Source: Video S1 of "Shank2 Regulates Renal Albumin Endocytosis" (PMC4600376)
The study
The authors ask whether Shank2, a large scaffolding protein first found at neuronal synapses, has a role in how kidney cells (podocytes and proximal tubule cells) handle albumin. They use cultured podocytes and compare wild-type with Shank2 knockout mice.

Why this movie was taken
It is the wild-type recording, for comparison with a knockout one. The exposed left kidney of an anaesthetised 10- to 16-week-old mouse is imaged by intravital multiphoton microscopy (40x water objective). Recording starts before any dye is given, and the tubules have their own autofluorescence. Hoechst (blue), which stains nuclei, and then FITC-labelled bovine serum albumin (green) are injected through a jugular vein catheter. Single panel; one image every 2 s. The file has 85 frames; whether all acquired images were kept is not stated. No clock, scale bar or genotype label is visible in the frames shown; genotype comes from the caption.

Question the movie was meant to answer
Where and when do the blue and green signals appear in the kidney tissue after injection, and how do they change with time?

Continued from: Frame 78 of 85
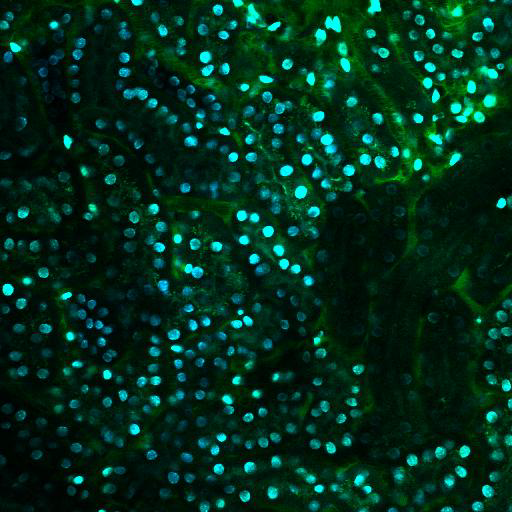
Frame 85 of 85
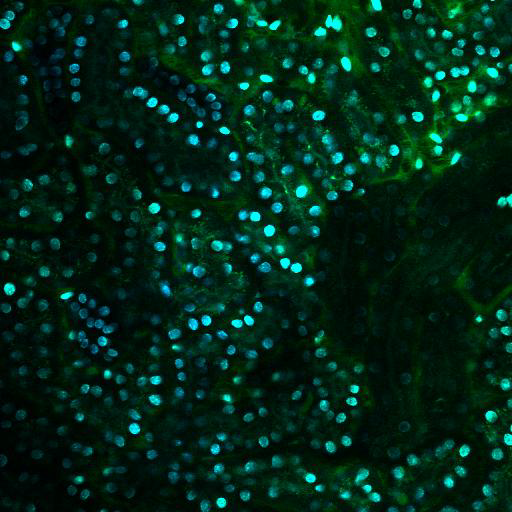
FITC-albumin is still in the peritubular capillaries as the record ends, but its signal has been falling steadily, and the tubules show no convincing uptake. Vessels across the field, including the one between central tubules and the branch entering the poorly stained region, lose roughly a third or more of their contrast from frame 78 to 85. Over the same frames many nearby nuclei dim or are replaced, while the crowded nuclei of a presumed distal segment sharpen, so the plane is moving gradually in depth throughout. That probably explains much of the fading. The vessels dim proportionally more than the Hoechst-stained nuclei, however, so a real fall in plasma tracer, as it spreads from the blood or the injection ends, cannot be excluded.

A patch of grains emerges in one proximal tubule as its overlying nuclei fade, which fits a new cut through vesicle-rich cytoplasm. The central threads and grains persist without sustained gain.

Overall, Hoechst entered from the blood side, staining scattered cells between tubules before tubule nuclei, whereas albumin appeared later and was resolved only in blood. That is little more than a minute of tracer if all images were kept, probably too short, with this autofluorescence, to rule out sparse filtration or endocytosis.

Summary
Before any dye arrives (frames 2-13), proximal tubule cells show only autofluorescence, including bright granules, while capillaries and nuclei are dark. Times assume every 2 s image was kept. Hoechst probably arrives at about 26-28 s (frames 14-15), as a glow along basal tubule edges and in scattered nuclei between tubules, probably endothelial or interstitial. Tubule nuclei become widely visible at about 42-50 s (frames 22-26), consistent with dye crossing from blood through the basal side of the epithelium and accumulating on DNA. Loading slows by about 100 s (frame 50).

FITC-albumin begins to fill dark capillary seams from about 94 s (frame 48), becomes unmistakable at about 110 s (frames 55-56), rises to frame 61, and stays confined to vessels as far as can be resolved. Vessel signal is steady over frames 67-76, then falls to about half to three fifths of that level by frame 85, while the plane drifts in depth. Normally, proximal cells recover filtered albumin by megalin- and cubilin-mediated endocytosis, but neither filtration nor uptake is distinguishable here. The kidney jerks at frames 61-64; losses and recoveries of signal then reflect depth, not dye handling.

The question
The movie answers this partly. It orders the signals: basal tubule edges and nuclei between tubules gain Hoechst first (frames 14-15), then tubule nuclei (frames 22-34), approaching a plateau by frame 50. FITC-albumin appears later in peritubular capillaries (faint from about frame 48, clear at 56), levels off and is still in vessels at frame 85. How much of the late fall is plasma clearance rather than focus is unresolved.

It does not settle albumin handling by tubule cells. No lumen visibly fills and the apical granules show no sustained gain, but those granules precede the tracer, no glomerulus is identified, and movement hides small changes. About 74 s of tracer is also short: in other mouse work, much injected albumin was found in S1 and S2 proximal segments in tissue fixed two to three minutes after injection [PMC9255719], and the study's wild-type recording at 20 min shows many bright grains in its tubules. This record alone says nothing about Shank2's effect.

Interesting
1. One sharply bordered region keeps a glow close to that of undyed tubules and only faint ring nuclei to frame 85, although FITC-filled vessels run through it, filling slightly later than elsewhere. It may have been poorly perfused while Hoechst passed; its cells may instead take up little dye or export it by ABC transporters such as ABCG2, which removes Hoechst from other cells [PMC5381900]. Confidence is moderate that depth alone is not the cause, low in which cause. Test by tracking red-cell speed there during a second Hoechst dose, with and without an efflux inhibitor.

2. Tubule nuclei are mostly rings or crescents at frame 34, and many are mottled or filled discs by frame 56. Peripheral DNA may bind the first dye and delay its spread inward. Confidence is low to moderate, because the plane also moved and many nuclei saturate the display. Test by following single nuclei in fast, unsaturated z-stacks at different Hoechst doses.

3. Crowded nuclei in segments with little autofluorescence stain more weakly than proximal nuclei. These are probably distal or collecting cells, which lack visible autofluorescence in intravital imaging [PMC8988037], with slower entry or stronger efflux; moderate confidence in the difference, low in the cause. Test with segment-specific reporters or lectin staining after imaging, and with efflux inhibitors.

